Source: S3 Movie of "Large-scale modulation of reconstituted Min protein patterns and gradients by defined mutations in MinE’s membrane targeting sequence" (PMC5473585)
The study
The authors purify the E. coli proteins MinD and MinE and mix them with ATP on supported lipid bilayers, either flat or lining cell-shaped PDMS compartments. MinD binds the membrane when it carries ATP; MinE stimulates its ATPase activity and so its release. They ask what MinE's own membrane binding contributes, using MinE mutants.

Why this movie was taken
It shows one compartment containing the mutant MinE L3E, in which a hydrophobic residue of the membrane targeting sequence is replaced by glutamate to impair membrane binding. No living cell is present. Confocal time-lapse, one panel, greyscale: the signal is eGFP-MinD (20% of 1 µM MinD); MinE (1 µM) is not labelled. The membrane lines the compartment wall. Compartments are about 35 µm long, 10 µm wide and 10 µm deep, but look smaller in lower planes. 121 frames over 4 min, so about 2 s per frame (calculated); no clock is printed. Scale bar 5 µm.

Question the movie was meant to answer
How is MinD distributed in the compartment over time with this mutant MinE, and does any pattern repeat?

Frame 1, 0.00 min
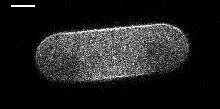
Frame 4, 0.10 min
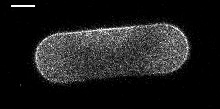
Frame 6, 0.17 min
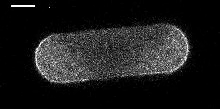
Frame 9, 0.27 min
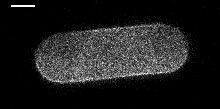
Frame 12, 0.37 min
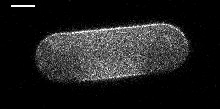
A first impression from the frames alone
MinD circulates as a mirror-image pair of loops, with both caps in phase and the two long walls out of step. Seen: both caps fill and empty nearly together (0.17, 0.90, 1.23, 2.40, 3.07, 3.77 min). One wall then recoats from the caps inward, haze returns across mid-length, and a coat reappears at the middle of the other wall (0.27, 1.00, 2.83 min). Inference: one loop runs in each half, with opposite senses, so the net phase winding round the wall should be zero. Equivalently, a two-caps-versus-middle oscillation and a wall-to-wall oscillation share one period and are locked about a quarter cycle apart. This is neither pole-to-pole switching nor a single rotation round the wall. The rotating L3E compartment in the same study has loops turning in the same sense, so the same proteins may support topologically different states. The background does not predict this pattern.

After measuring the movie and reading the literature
MinD circulates in two mirror-image loops
In the one chamber filmed, MinD leaves the middle of one side wall, sweeps round both ends almost at once, meets at the other wall and then reappears at the start; the paper already names this 'bidirectional rotations', and measurement adds that the two opposite turns cancel, while how the loops close across the middle is unproven.

What cannot be shown comes first. There is one focal plane, so no test can separate a wave on the floor membrane from haze. The tests that could be run do not favour a travelling lumen wave. Filling the interior mathematically from near-wall signals, with diffusion but no reaction, recreated both opposite-sense phase points and 77-92% of the interior oscillation. A simple mixture of the two side-wall signals fits the mid-length haze well (R2 0.986). Fixed bright spots inside the outline gave mixed evidence: 9 of 15 oscillate beyond their haze, as membrane patches might, but the four significant ones at mid-length peak together (0.76-0.80 cycle), without the lower-to-upper order that a crossing wave should give.

What is seen is firm, in one compartment over about 11 cycles of 21.8 s. The coat peaks at the middle of the upper wall, then at both caps about a third of a cycle later, the right leading the left by 0.9 s, then on the lower flanks at half a cycle, and last at lower middle at 0.79 cycle. The upper wall then recoats from its middle. The phase map has two opposite-sense still points, 17.8 um apart, in 10 of 10 time windows, and winding round the wall is zero at 3 of 3 insets. The quarter-cycle lag (0.22) restates this map rather than adding evidence.

None of four other compartment movies shows this. The unidirectional L3E compartment has two like-sense points and winding -2, so the reader's contrast holds for one compartment of each kind. Travelling-wave, pole-to-pole and wild-type movies have winding 0 and no lasting pair.

So bidirectional rotation of the wall coat is about 95% likely. How the loops close is open: floor wave about 40%, passive haze about 30%, near-synchronous coating of the mid floor about 30%. The wells are drawn with a membrane floor, and centre amplitude exceeds the passive fill by 18-25%, which is why passive haze alone does not win. Cause is untested, and fluorescence shows where MinD is dense, not which molecules move.

The biology is the paper's own. It titles this movie bidirectional rotations, draws opposite arrows round both poles in Fig 3, contrasts the unidirectional mode, and plots the width kymograph in S2 Fig. Chambers with several rotation centres are known for wild-type Min (PMC5217063). The remainder is descriptive: winding 0 against -2, which might help separate two modes the authors pooled as sometimes hard to distinguish. With one example of each, I score it low.

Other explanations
(1) Wall pattern plus passive lumen haze, about 30%. For: non-reacting fill from 1.25-1.9 um inside the edge recreates both opposite points within about 5 px and 77-92% of interior signal, and the like-signed pair in S4; at mid-length, a simple mixture of the two side-wall signals fits with R2 0.986. Against: centre underpredicted (21-23 against 27), and the excess oscillation of 9 of 15 spots leads its haze by a median 0.12 cycle. The fill boundary may itself contain floor signal. (2) The mid-length floor coats nearly all at once, without a crossing wave, about 30%: spots peak together at 0.76-0.80, but only four are significant. Explanations 1, 2 and the floor wave share the same wall pattern. (3) Standing wall-to-wall oscillation: rejected by progressive phase round both caps. (4) Pole-to-pole switching or single rotation: rejected by caps nearly in phase and winding 0. (5) Two locked modes: a restatement of the same phase map. (6) Drift, bleaching or splicing: under 2%.

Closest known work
Nearest: PMC5473585 (opened; source), same movie, mode named, drawn and plotted as a width kymograph. Left as new: winding numbers (0 against -2), position of the phase points and lags, in one compartment of each type. PMC5217063 Caspi and Dekker 2016 (opened, passages): spiral rotations of wild-type Min in enclosed chambers, those with 'more than one rotational center' pooled as rotations; rotation hardly seen above aspect ratio 2.8; counter-rotating spirals cited on flat membranes. Differs: wild type, enclosed, no mirror-pair phase map in passages read. PMC4215534 Zieske and Schwille 2014 (opened, passages): short-axis and complex oscillations in wider compartments, irregular patches with MinE(delta3-8). PMC4923923 Wu 2016 (opened, passages): transverse, rotational and multistable modes in shaped cells. PMC9177070 Takada 2022 (opened, passages): travelling/standing selection in droplets.

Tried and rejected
Duplicate frames, bleaching, shuffling, sliding windows, three insets, S4/S5/S6/S2 comparison. A one-window +1/-1 pair one pixel apart in S5 was taken as noise. Went against my reading: passive fill with D = 5, 16, 60 um2/s and infinite reproduces the phase points; two-wall mixture explains mid-length haze, R2 0.986, although with a fitted gain of 0.74+0.09i and amplitudes off by up to about 4 units; spot excess has no lower-to-upper order at mid-length. Spots: 9 of 15 significant, of which 6 lie within 0.125 cycle of their haze; 14 of 22 at a looser threshold, 8 within 0.125; relative modulation higher than surroundings in 11 of 15. The earlier statement that spots oscillate in phase with haze held for total spot signal, not for the excess, which leads.

